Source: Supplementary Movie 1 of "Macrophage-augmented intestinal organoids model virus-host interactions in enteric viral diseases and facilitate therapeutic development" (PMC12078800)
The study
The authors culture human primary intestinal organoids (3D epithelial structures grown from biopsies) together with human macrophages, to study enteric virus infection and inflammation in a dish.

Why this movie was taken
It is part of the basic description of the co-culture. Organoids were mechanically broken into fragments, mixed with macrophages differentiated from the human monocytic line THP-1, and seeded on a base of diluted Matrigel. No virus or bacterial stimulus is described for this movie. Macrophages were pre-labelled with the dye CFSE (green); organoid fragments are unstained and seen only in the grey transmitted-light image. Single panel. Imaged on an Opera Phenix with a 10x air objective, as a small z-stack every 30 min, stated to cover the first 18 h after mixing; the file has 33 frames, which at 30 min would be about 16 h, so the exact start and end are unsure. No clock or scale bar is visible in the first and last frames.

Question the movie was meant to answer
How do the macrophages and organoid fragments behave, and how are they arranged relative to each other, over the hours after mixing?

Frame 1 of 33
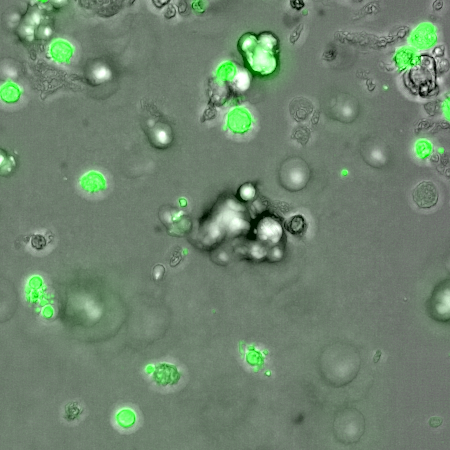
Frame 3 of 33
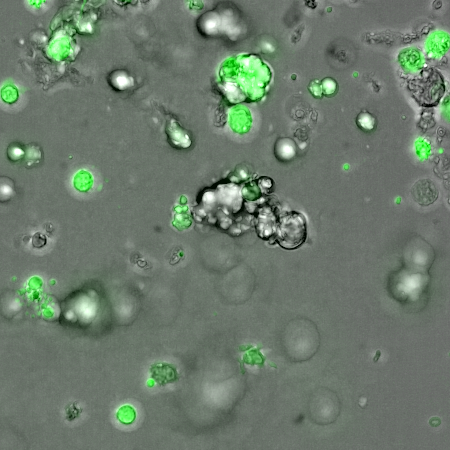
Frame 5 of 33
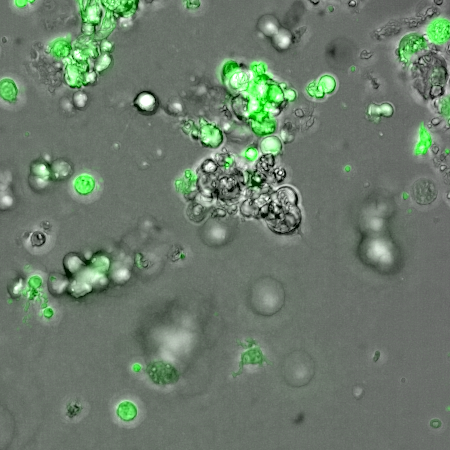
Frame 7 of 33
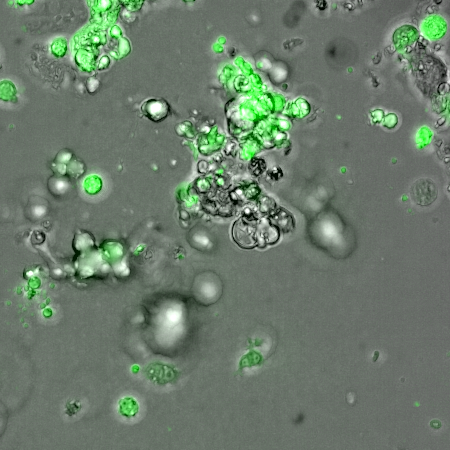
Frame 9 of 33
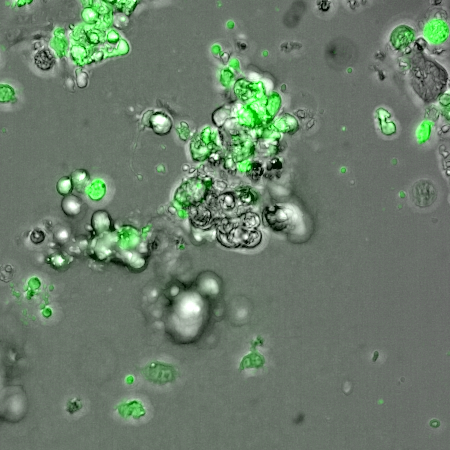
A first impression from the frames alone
Inward transport seems to depend on height above the base, not on cell type. In frames 4-6 the large blurred clump passes across the position of an isolated CFSE-labelled macrophage, which stays in place with its satellite body undisturbed. At least two blurred spheres converge on this clump at about the same time, from a different direction than its own path. In-focus debris and macrophages hardly move. The moving bodies sharpen as they arrive. This suggests two layers: cells fixed on the base, and an upper layer sinking or being drawn toward shared collection points. A uniform pull by the cluster would have moved the base layer too. If so, early macrophage-epithelium contact in this co-culture is largely set by transport physics rather than chemotaxis. Blurred spheres that settle at the lower-left edge after frame 8 do not join, so capture is local or ends early.

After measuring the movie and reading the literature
Floating cells converge while cells below stay put
In one movie of gut-organoid fragments mixed with macrophages on soft gel, 10 of 12 tracked out-of-focus bodies moved quickly while 6 of 7 tracked isolated macrophage objects in focus shifted under 11 pixels; what moves them is untested.

The cause cannot be tested here: the file has no matrix beads, no raw z-stacks, no inert or fixed-cell control and no second time-lapse. What follows is one field of one movie.

When organoid fragments and macrophages are mixed on dilute Matrigel, two kinds of motion are seen. Of 7 isolated, in-focus macrophage objects tracked in CFSE, 6 shifted under 11 pixels in the first nine frames and 1 moved 17. Of 12 blurred bodies tracked, 10 moved quickly and 2 did not; by eye 7 joined the aggregate. In the clearest event a large blurred clump passes over a labelled macrophage at frames 4-6 and the macrophage does not follow. Attached debris is fixed, so this is not drift. Bodies come from several sides, and a convergence model fits better than uniform drift (R2 0.60 against 0.28), though it has one more parameter and its centre misses the main cluster. The clump and the spheres first travel in similar directions; one sphere turns toward the clump only at frames 5-6.

The claim that height sets transport is only partly supported. Pooled blur correlates with step size (rho 0.57), but time does too, and within three tracks there is no significant positive trend, one being negative. One sphere stays blurred for over 20 frames while moving little. Attachment to the base could explain the split at least as well. Height and attachment are both inferred.

The reader argued that a pull would have moved the base layer. It need not, since attached cells could resist. For pulling: a clump and single spheres have similar speeds (31 against 21-27 px/frame), one sphere swerved toward a neighbouring clump, and one small particle drawn inward returned about 30 px outward in one interval. Against: that particle was the smallest and slow, as settling predicts; its return could be a detaching thread; some blurred bodies never joined. Sinking into dips and active pulling by cells remain open.

The paper says the cells migrate and integrate; Fig. 1b crops out the static macrophages, and the passages read contain no tracking. The nearest known work, a cancer co-culture under Matrigel, shows layered centripetal gathering with bead-proven gel movement; endothelial cells also draw Matrigel in, and intestinal organoids move and fuse. What is left as new is a similar pattern in an organoid-macrophage mix, mechanism unshown. Movie 2 cannot test it.

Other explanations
1. Passive sinking and rolling into dips of an uneven gel (the reader's transport physics): 30%. For: several bodies sharpen as they arrive; J stops on focusing; U is slow and small; pooled blur-step correlation. Against: clump and single spheres have similar speed, B's swerve (1 event), motion of A while sharpening, U's return (n=1). A dip that changes with time is not excluded.
2. Active crawling or protrusion-mediated pulling by the cells: 20%. For: intestinal organoids migrate in Matrigel at 10-20 um/h, and macrophages are motile. Against: no protrusions seen on the blurred spheres, but defocus could hide them; unlabelled U moved too, though U's nature is unknown.
3. Convection or imaging effects: 5%. Against: debris is fixed, directions differ around the field, bodies meet and stay together.
Chemotaxis was not tested. The isolated in-focus macrophages counted did not approach the cluster in f1-9, which says nothing about those already in clumps.

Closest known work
Nearest, PMC8678614 (passages opened): two cell types under Matrigel; invasive cells in the upper gel converge by ECM-mediated 'collective pulling', beads show gel pulled to the centre, inert cells form a separate lower layer. Same: layered, centripetal gathering. Differs: cell types, thick 100% Matrigel, upward invasion, bead proof. Left as new: only that a similar two-class motion is seen in an organoid-macrophage mix; its mechanism is not shown.
PMC6327038 (opened): endothelial cells recruit Matrigel and embedded beads; deformation largely permanent, unlike U's return.
PMC6514079 (opened): chicken intestinal organoids migrate and fuse in Matrigel; ROCK inhibition prevents fusion; read as active migration, no macrophages.
PMC9424768 (opened): smooth-muscle cells move toward each other on Matrigel with collagen, less so on glass; crawling cells.
PMC5338862 (opened): aggregate coalescence in 3D Matrigel, tumour cells.
PMC4366230 (abstract only): computer-assisted study of tumorigenic aggregate coalescence.

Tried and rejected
Whole-field phase correlation was misled by moving bodies, and grey template matching of MP1 jumped onto clump A; CFSE-only centroids replaced them. The template track of U failed after f19; blob tracking recovered it. Blurred-body seeds were chosen by eye, then refined and overlaid; bodies were chosen for visibility, so the 10 of 12 is not an unbiased sample. Stage drift and uniform flow rejected. Blur as a law for speed rejected within tracks. No permutation test of the convergence fit was run. Pixel size unknown, so no speeds in micrometres. One search on settling in soft Matrigel gave nothing close.

